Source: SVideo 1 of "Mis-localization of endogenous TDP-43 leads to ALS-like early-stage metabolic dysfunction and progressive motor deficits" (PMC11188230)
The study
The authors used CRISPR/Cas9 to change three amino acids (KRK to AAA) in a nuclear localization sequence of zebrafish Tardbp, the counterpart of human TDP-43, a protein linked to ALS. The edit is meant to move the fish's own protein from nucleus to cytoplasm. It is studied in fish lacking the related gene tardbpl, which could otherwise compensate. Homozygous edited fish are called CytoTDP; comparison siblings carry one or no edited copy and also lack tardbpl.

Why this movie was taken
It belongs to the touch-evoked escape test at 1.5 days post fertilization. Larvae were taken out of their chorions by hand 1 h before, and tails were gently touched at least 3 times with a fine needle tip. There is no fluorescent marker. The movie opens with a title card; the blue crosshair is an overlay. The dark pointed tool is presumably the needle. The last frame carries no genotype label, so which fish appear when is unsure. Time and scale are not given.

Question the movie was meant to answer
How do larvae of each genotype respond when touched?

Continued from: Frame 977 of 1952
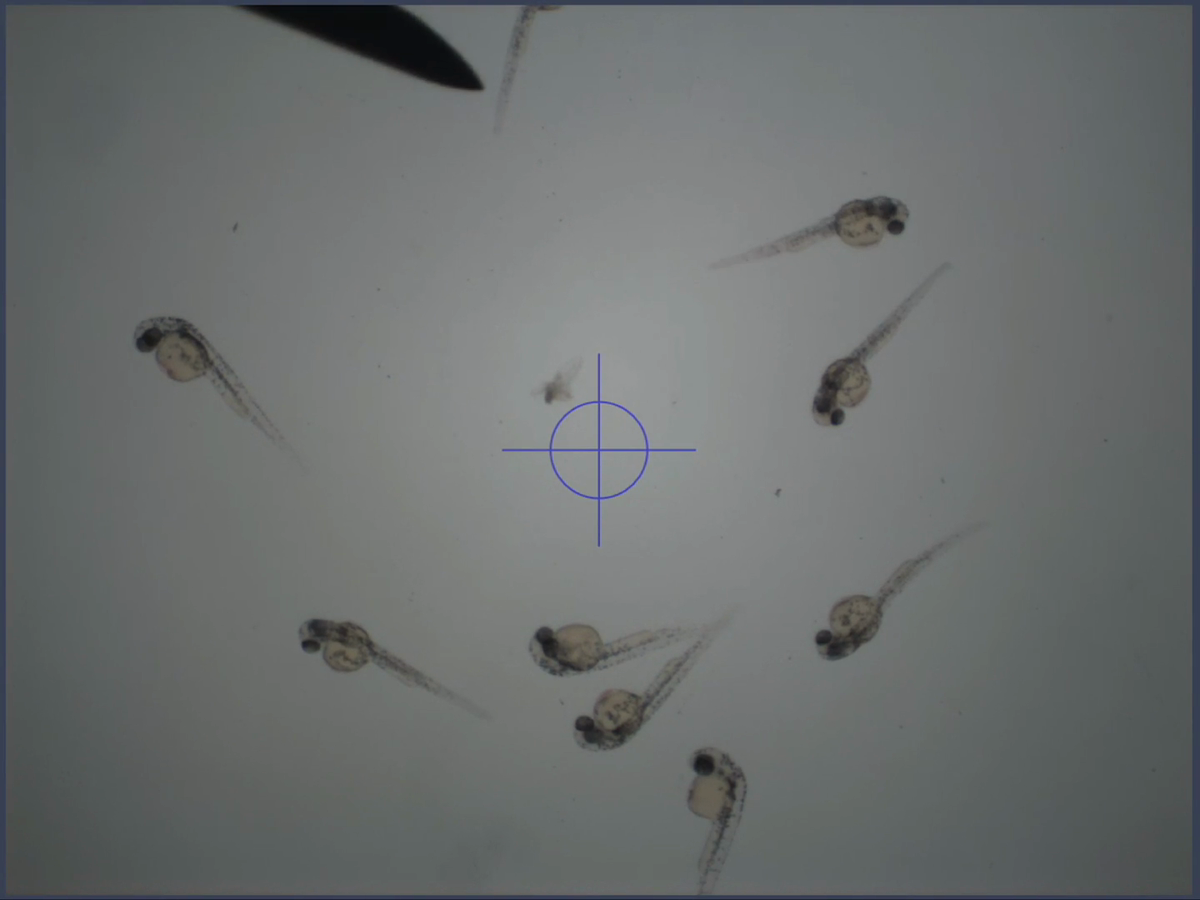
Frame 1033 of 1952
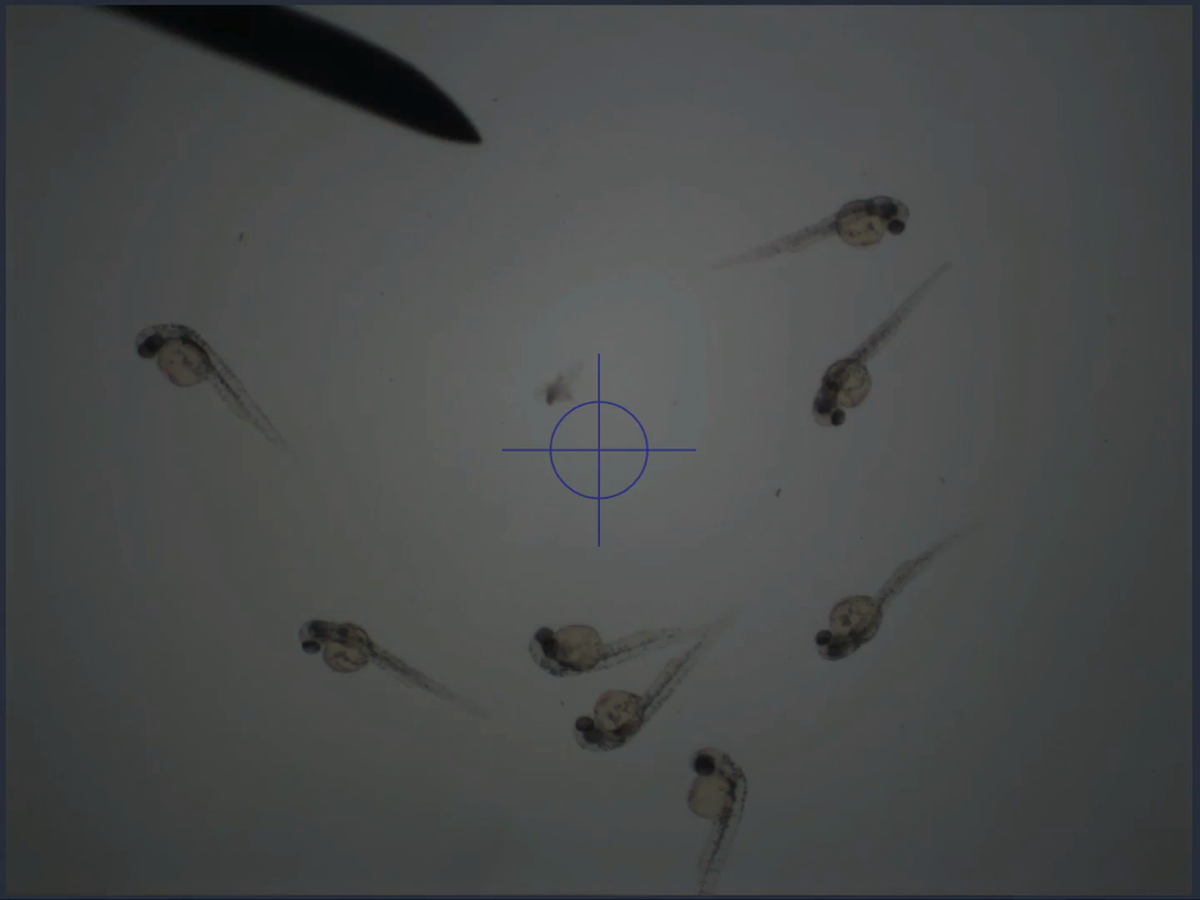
The last stimulated control larva also escapes. Only its tail is in view, and it lies still beside the needle until the tip comes right up to it. The tail then sweeps away as a blur while the tip advances only slightly, and it is almost out of view soon afterwards. That points to active movement rather than drifting or a simple push. The body is beyond the edge of view, so the bend and the swim themselves are inferred. The sequence again fits contact exciting Rohon-Beard neurons, which in turn recruit the motor circuit.

The other larvae hold their places, apart from a very slight shift of one at the side, probably water drag. Several of these are earlier swimmers, so they have returned to rest instead of staying aroused.

The picture is now dimming, apparently ending this group. These controls set the benchmark: most touches evoked brief escapes. They were not all tested equally, however, and held pictures hide the exact delays, so no response rate or latency can be given.

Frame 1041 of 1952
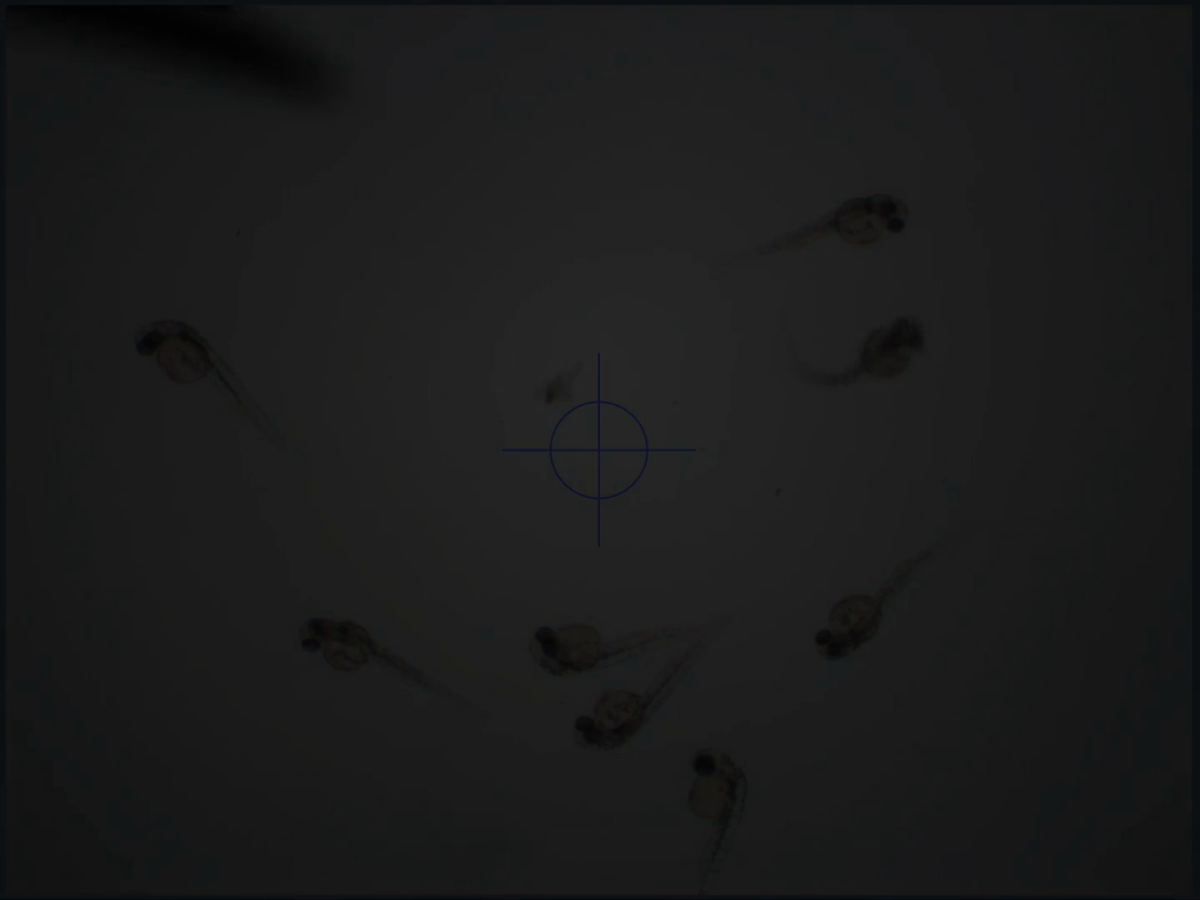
A control larva's trunk motor circuit fires without a visible touch. While the needle withdraws far away, a resting larva at the side throws itself into a tight, blurred bend within three frames. By the end its head points nearly the opposite way and its tail is still strongly curved, but its body has moved only about a quarter of a length. One-sided muscle contraction explains this rapid reversal better than drift does, though whether swimming follows cannot be seen.

The bend is probably spontaneous, arising from the larva's own motor circuits. A weak water disturbance is possible, but its neighbour, closer to the needle, stays still. The dimming is probably an editing fade, as with the title card, so a light response is unlikely.

This corrects the earlier inference that stillness argues against spontaneous movement: it is uncommon here but does occur, so the odd movement near the needle need not be touch-evoked. The repeated escapes on tail contact remain good evidence for a touch response.

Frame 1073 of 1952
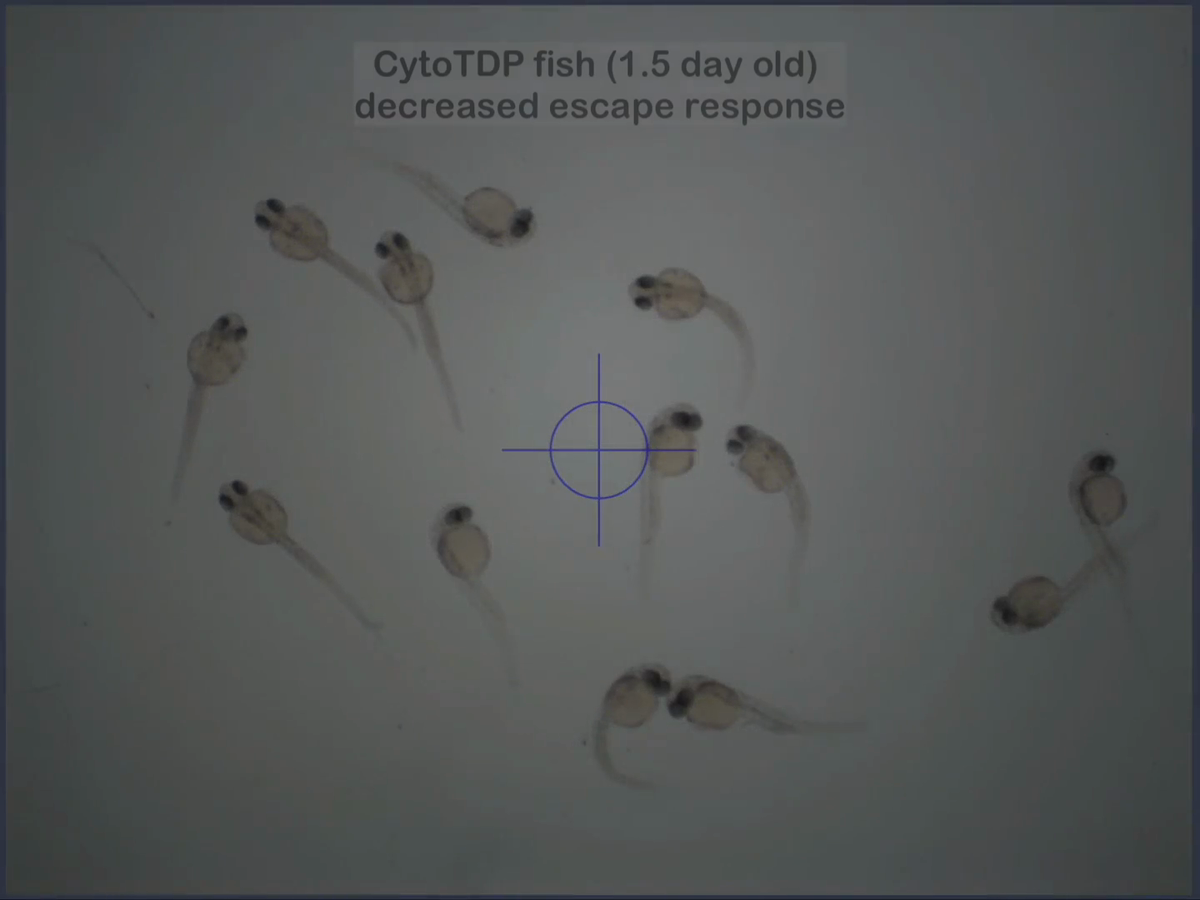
The CytoTDP larvae are at rest and have not been challenged. The caption now identifies this group as the edited fish: thirteen lie still over the few frames shown, with no needle in view. Controls also rested between touches, so this stillness cannot yet be read as paralysis. "Decreased escape response" is the authors' conclusion, still to be tested here.

Their anatomy narrows the options. Each has dark eyes, a rounded yolk and an extended trunk and tail, so cytoplasmic Tardbp, if the edit works as intended, has not prevented the body plan from forming. Their skin, however, almost lacks the dark melanophores that dot the head, yolk and trunk of the controls. Melanophores come from the neural crest and darken progressively in the second day, so this could mean a developmental delay, a pigment-cell defect, or a different genetic background; the dark eyes argue against a general block of melanin. If it is delay, weak swimming would be expected from a younger circuit.

Several tails curve gently and one hooks strongly. Because the bends persist without movement, they are probably resting posture or body shape, perhaps left over from the chorion, rather than escape contractions. Uneven muscle tone is possible but untested.

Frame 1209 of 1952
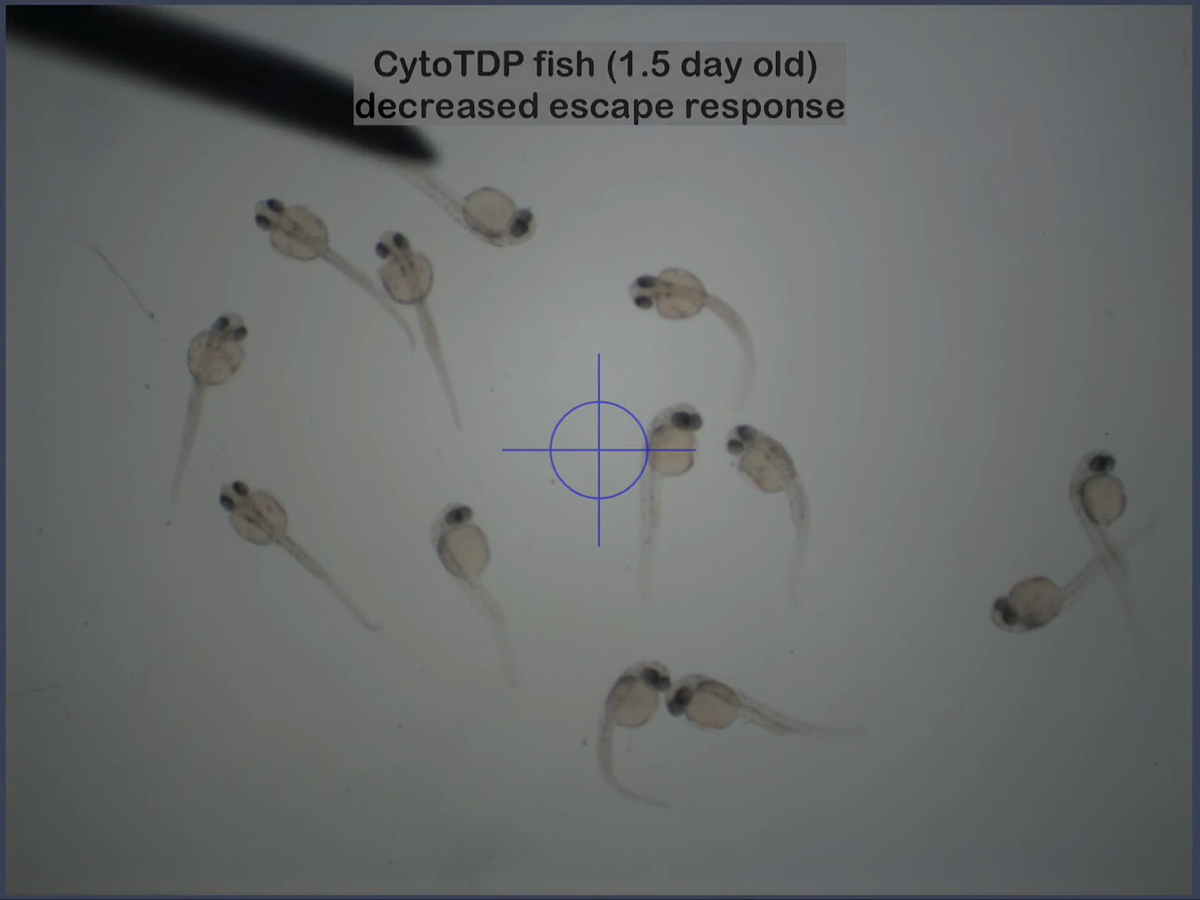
The CytoTDP larvae remain at rest as the first challenge begins, with no escape yet. The needle arrives only late in the interval, and its tip now overlies the tail of the larva nearest it, whose head, yolk and visible trunk have not shifted. This is not yet evidence of a failed response: the tip looks out of focus, so it may be above the tail, and controls also stayed still while the needle hovered. If the skin is being pressed, Rohon-Beard input has not produced visible muscle output so far.

Before the needle appeared, the strongly hooked larva's tail opened slightly and then held its new, still curved shape. That modifies the earlier reading of a fixed posture: part of the bend could be relaxed, perhaps as weak muscle tone fell, though passive settling is as likely. The lack of spontaneous coils or swimming means little, since these were rare in controls too.

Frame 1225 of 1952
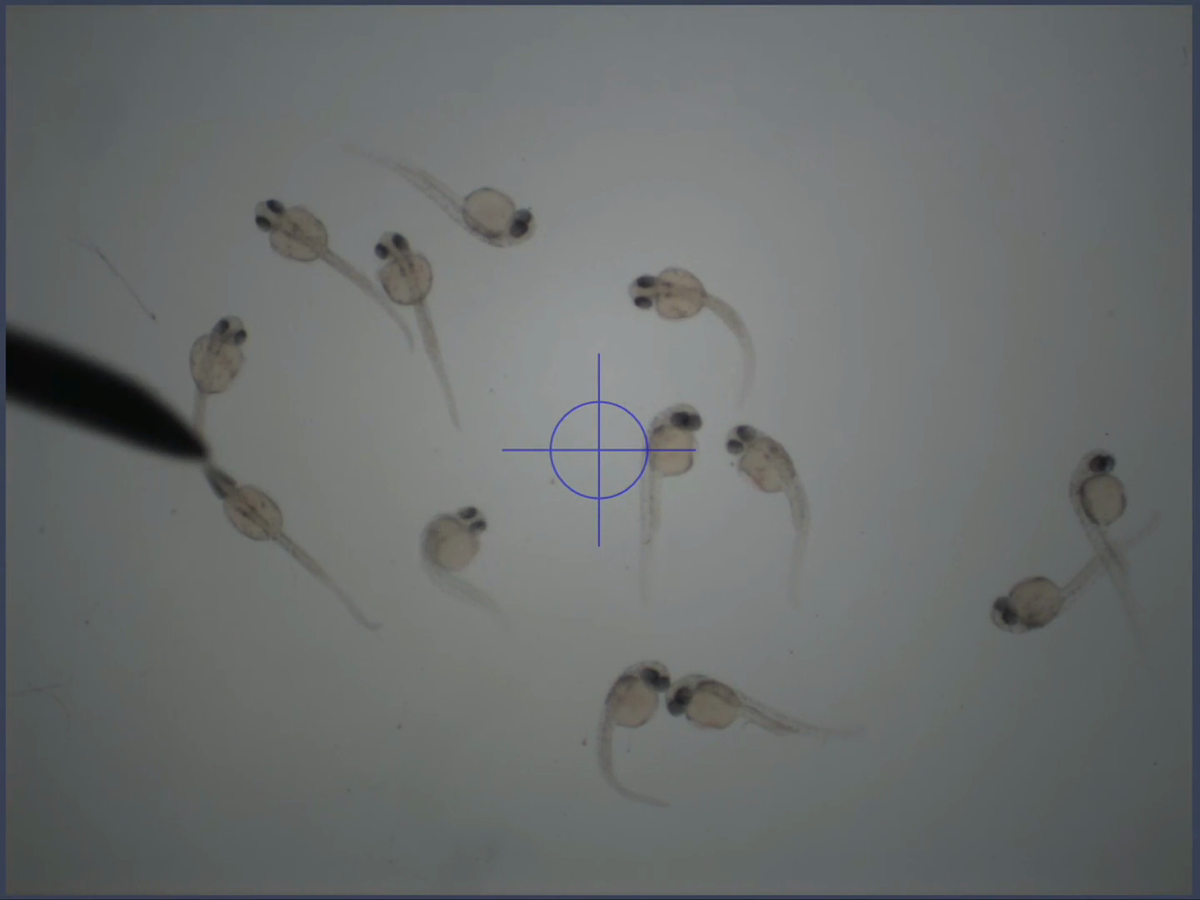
A CytoTDP larva contracts its trunk although the needle is nowhere near it. Within about five frames its head swings round and its blurred trunk curves, while its tail tip stays almost in place. This probably spontaneous bend shows that motor neurons, neuromuscular synapses and muscle can still produce some force in this fish, so complete paralysis does not explain the group's stillness. Swimming has not followed yet, and a weak water disturbance cannot be excluded.

The first challenged larva is unmoved now that the needle has left its tail, as is the next one the tip crosses, but contact remains unproven because the tip is blurred above both. The tip then passes over a third larva's yolk and tail base without an escape. By the end, that larva's tail no longer lies where it did and its body has shifted slightly. The needle may have pushed the tail toward the neighbour's head, or active bending may have begun; the overlap hides which.

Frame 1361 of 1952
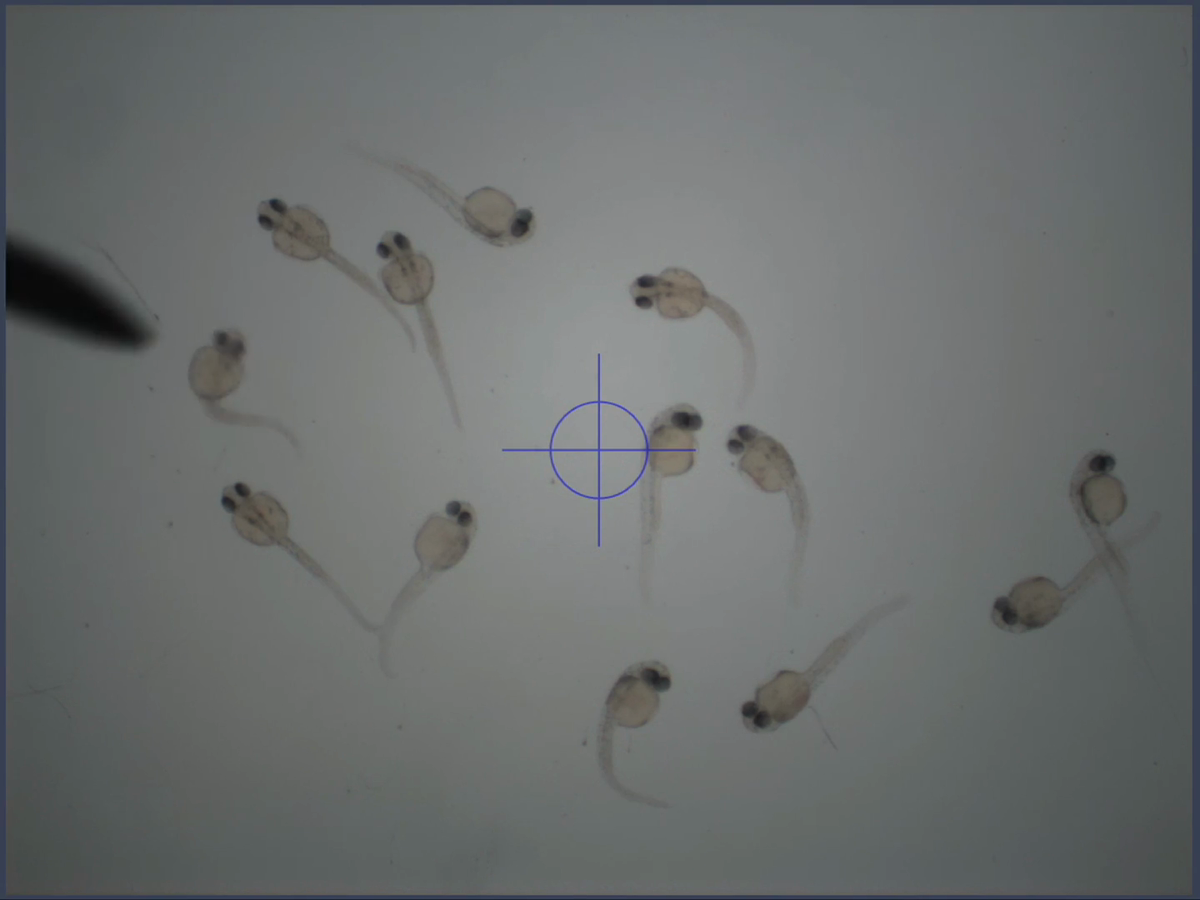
The touched CytoTDP larva answers with two coils, one to each side, and almost no travel. The needle tip comes to its tail and stays there without a response at first. The head then swings round, and the trunk folds into a tight coil with the needle still near; the coil reopens, and by the last frame the trunk is bending to the opposite side, the needle now lifted away. The yolk has barely moved. Rohon-Beard input has probably reached motor neurons and muscle on both sides. In other work, paired coils on alternate sides appear at about 24 hours, just before touch-evoked swimming (PMC8492062), so this looks like an immature form of alternation. The tail was straight once the needle first cleared it, so its earlier change was probably pushing or concealment.

The untouched larva seen bending folds tightly, then straightens almost where it began: active contraction without swimming. Another untouched larva coils, separates from its neighbour and straightens under half a body length away, so some can generate a little thrust. A larva whose head lay under the needle stays still, but contact is uncertain. Delayed maturation or poorly patterned motor output would both fit.

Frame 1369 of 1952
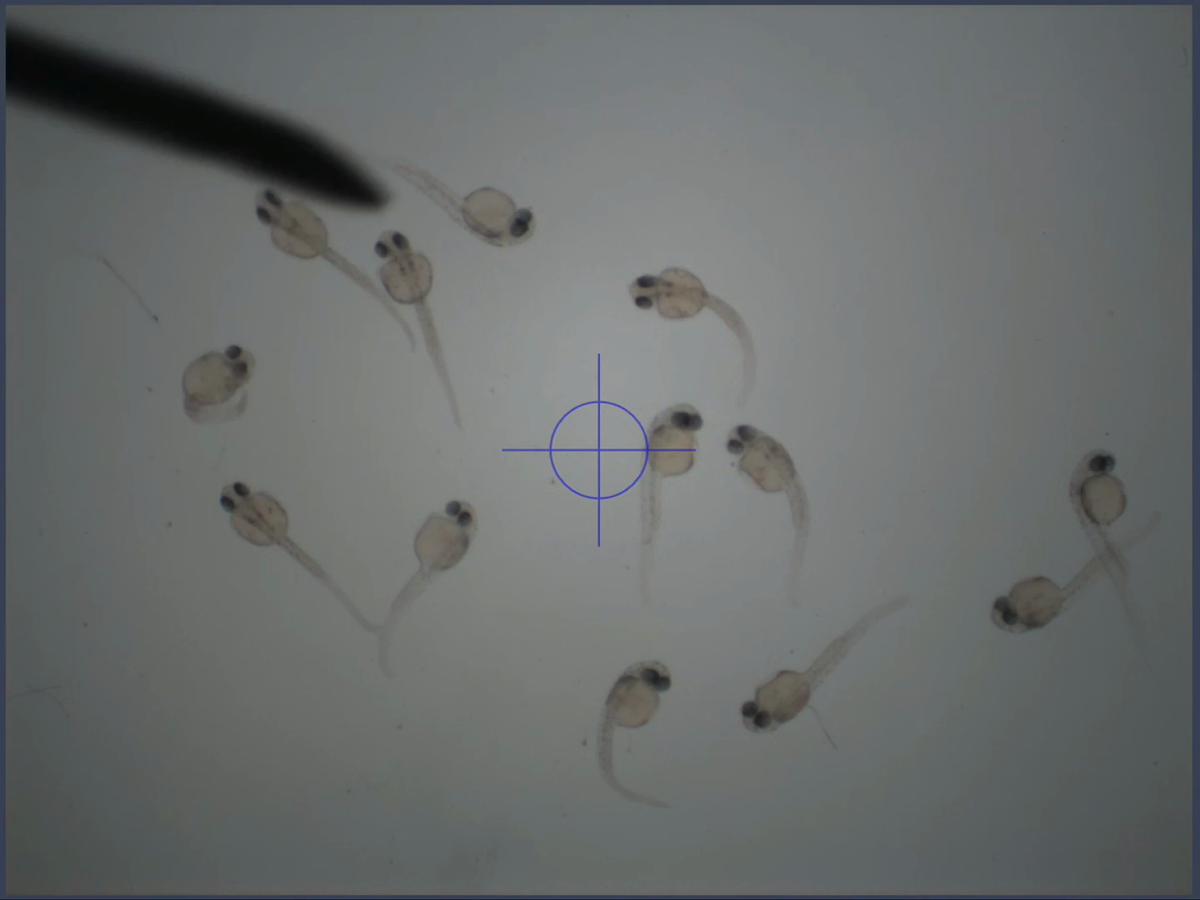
The touched CytoTDP larva completes its second coil, on the side opposite the first, after the needle has moved off to other fish, so a push no longer explains it. Within about three frames the tail folds against the yolk and the head swings toward it, with the yolk almost in place.

If the needle triggered this, sensation, spinal relay, neuromuscular transmission and muscle all work at least partly in this fish, on both sides of the trunk. A strong coil also argues against simple muscle weakness. The circuit can evidently switch sides, but it does so as separate whole-body coils instead of the tail beats that carried controls away. In normal development such double coils precede swimming (PMC8492062), so delayed maturation fits well; faulty timing between the two sides is an alternative, and a later swim is still possible.

Meanwhile the shaft passes over another larva's head and yolk, and its head shifts only slightly, probably from water drag. The tip now lies by a third larva's tail; its body is still, and contact is uncertain.

